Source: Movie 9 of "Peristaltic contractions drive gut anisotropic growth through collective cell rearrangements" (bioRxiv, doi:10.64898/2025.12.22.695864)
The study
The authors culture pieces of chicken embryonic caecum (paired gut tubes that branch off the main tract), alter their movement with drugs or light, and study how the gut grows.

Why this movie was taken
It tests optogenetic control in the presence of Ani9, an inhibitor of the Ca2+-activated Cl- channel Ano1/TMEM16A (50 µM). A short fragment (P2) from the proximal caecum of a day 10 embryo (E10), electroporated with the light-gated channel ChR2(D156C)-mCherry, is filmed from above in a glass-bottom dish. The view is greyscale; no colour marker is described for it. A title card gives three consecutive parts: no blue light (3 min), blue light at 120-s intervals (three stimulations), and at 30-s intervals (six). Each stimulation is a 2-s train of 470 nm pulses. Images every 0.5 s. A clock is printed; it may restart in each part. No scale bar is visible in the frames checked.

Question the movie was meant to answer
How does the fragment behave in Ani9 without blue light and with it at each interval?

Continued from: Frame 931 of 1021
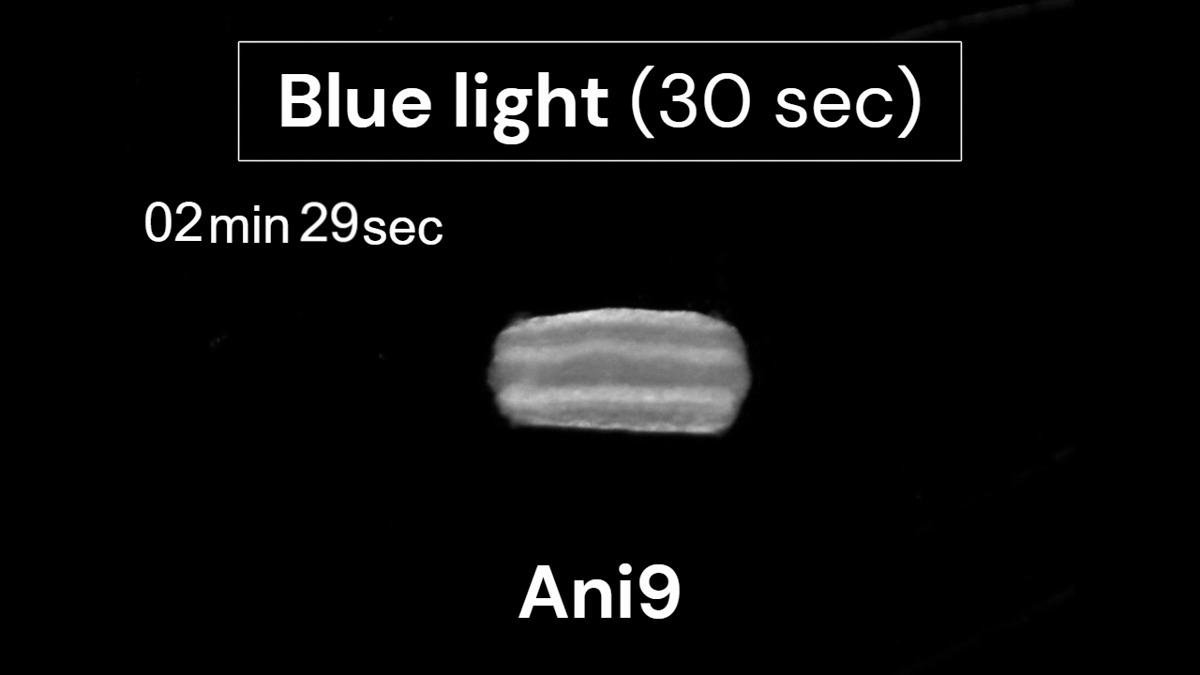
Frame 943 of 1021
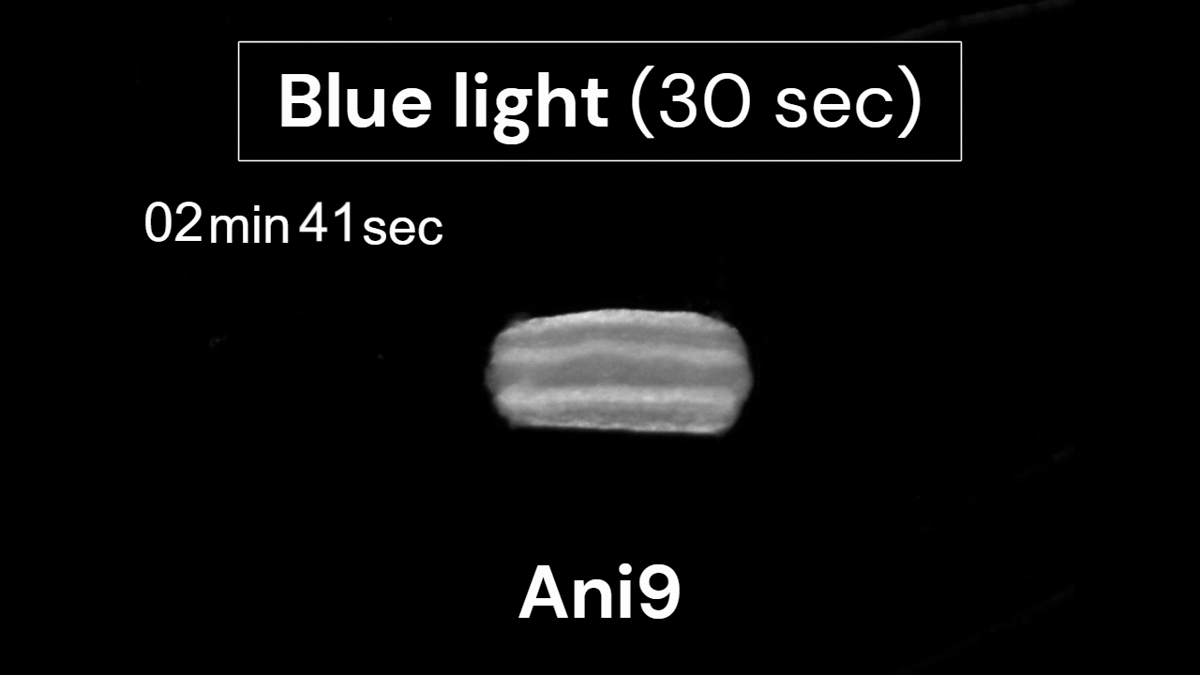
The circular muscle contracts a sixth time, so in Ani9 all six trains at 30-s spacing have evoked a squeeze, though this one is the smallest yet. The fragment is about 5% longer at 2 min 33 s than at 2 min 29 s, marginally below the fifth response, and more than half of that gain is gone by 2 min 41 s. The narrowing is only about 1-2%.

The contraction also appears later. At 2 min 31 s the wall has barely lengthened, whereas after a 120-s rest it had covered about two-thirds of its extension at the same clock delay. The lag has grown with each closely spaced train. The same growing lag appears in a vehicle-treated fragment from the same study whose squeezes stay stronger, so it need not reflect weakening; cells may reach threshold later at this pacing, or the trains may slip slightly behind the printed clock.

Following is therefore one-to-one but declining. Strokes also fall in that vehicle-treated fragment, from about 19% to 8%, so incomplete recovery at 30 s does not require Ani9. The fall is steeper here, but one fragment of each kind cannot show that the drug deepens it.

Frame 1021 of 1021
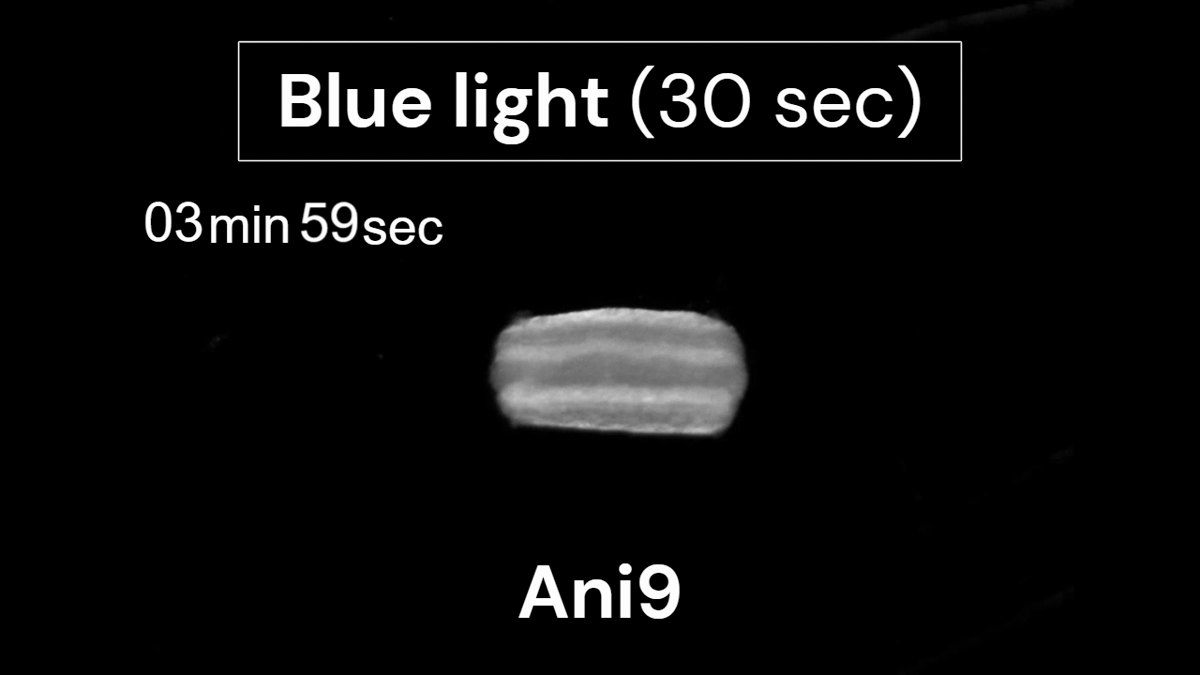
The circular muscle relaxes after the sixth train and then stays quiet, so six closely spaced pulses have not restarted a visible rhythm in Ani9. About half of the remaining shortening is over by 2 min 55 s. The fragment then creeps about 2% shorter by 3 min 59 s, with a slightly wider girth, probably through viscoelastic recoil or fading tone, and ends within about 1% of its length before 30-s pacing.

No squeeze appears when a seventh or eighth would have been due. Followed every 2 s, the wall only creeps back, so the pacing was not carried on by an entrained pacemaker strong enough to move it.

Overall, the wall in Ani9 shows no visible contraction without light, one strong contraction per train at 120 s, and one weakening contraction per train at 30 s. That fits a missing trigger with contractile machinery intact, Ano1 probably acting upstream of muscle depolarization. Companion movies of the study support it: vehicle-treated fragments contract spontaneously, and Ani9-treated fragments without ChR2 stay still under light at 120-s intervals. They do not exclude other targets of Ani9.

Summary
In the embryonic caecum, circular smooth muscle squeezes the tube when depolarization admits Ca2+. In more mature gut, ICC supply that depolarization partly through Ano1, the channel Ani9 blocks. Here the wall stayed relaxed in Ani9 through three minutes without light, its length varying by less than 1%. Light trains at 120-s intervals then evoked three nearly equal contractions, near 0, 2 and 4 min on the restarted clock. Each lengthened the fragment by about a sixth within 3-5 s as it narrowed by 7-8%, as tissue of near-constant volume squeezed around its girth must. Relaxation was fast, then slow. Two further minutes without a train, after 5 min 59 s, brought no contraction, only slow creep. At 30-s intervals, six trains evoked six contractions, but strokes shrank from about 17% to 5% and the wall stayed roughly 3-5% elongated between trains. After the last train the muscle relaxed to within about 1% of its resting length by 3 min 59 s, without a visible rhythm. ChR2 current probably replaced the missing trigger.

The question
In Ani9 the fragment shows no visible contraction without light, one strong contraction per train at 120 s, and one progressively weaker contraction per train at 30 s. The movie answers this clearly as a description of one fragment. Frames 121-301 show quiescence; frames around 305, 425 and 545 show the 120-s peaks, with relaxation by 421, 541 and 661; frames 663-781 are a live, unlit interval; frames 783-943 cover the 30-s responses, and 1021 the final rest. No squeeze appears between responses at 2-s steps. The mechanism is answered partly. Companion movies supply two controls: vehicle-treated fragments contract spontaneously, and under light at 120-s intervals Ani9-treated fragments without ChR2 stay still while ChR2-carrying ones lengthen by about a fifth per train. Light therefore acts through ChR2, and the silence goes with the drug. Ani9 is selective for ANO1 over ANO2 but partly inhibits volume-regulated anion channels at 3-10 µM (PMC4878759), and 50 µM was used here, so the target is not proven.

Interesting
Closely spaced contractions weaken without fusing into sustained tone. ChR2, Ca2+ channels or Ca2+ stores may recover incompletely in 30 s. I am sure of the decline, unsure of its cause. A vehicle-treated fragment paced the same way also declines, from about 19% to 8%, so Ani9 is not required, though it could deepen the fall. Ca2+ imaging with voltage recording, a faster-closing opsin, and repeats in both conditions would separate these.

The muscle begins relaxing within about 10 s, although D156C stays open with a time constant of about 76 s in other cells (cited in PMC10245550). Ca2+ channel inactivation or Ca2+-activated K+ channels may end the squeeze. This is a guess, because channel closure here is unknown. Voltage recording, closing D156C early with longer-wavelength light, and blocking K+ channels would test it.

Contraction stretches the fragment, yet its length at the end is within about 1% of that before 30-s pacing, so the strain is nearly elastic over minutes. Circular muscle probably dominates: it forms a closed ring in chick caecum by E9 (PMC5319669), while longitudinal muscle is barely distinguishable in chick small intestine even at E12.5 (PMC12680748). Muscle staining of these fragments, and pacing for hours to days while tracking length, cell division and tissue alignment, would show whether repeated strain becomes growth.

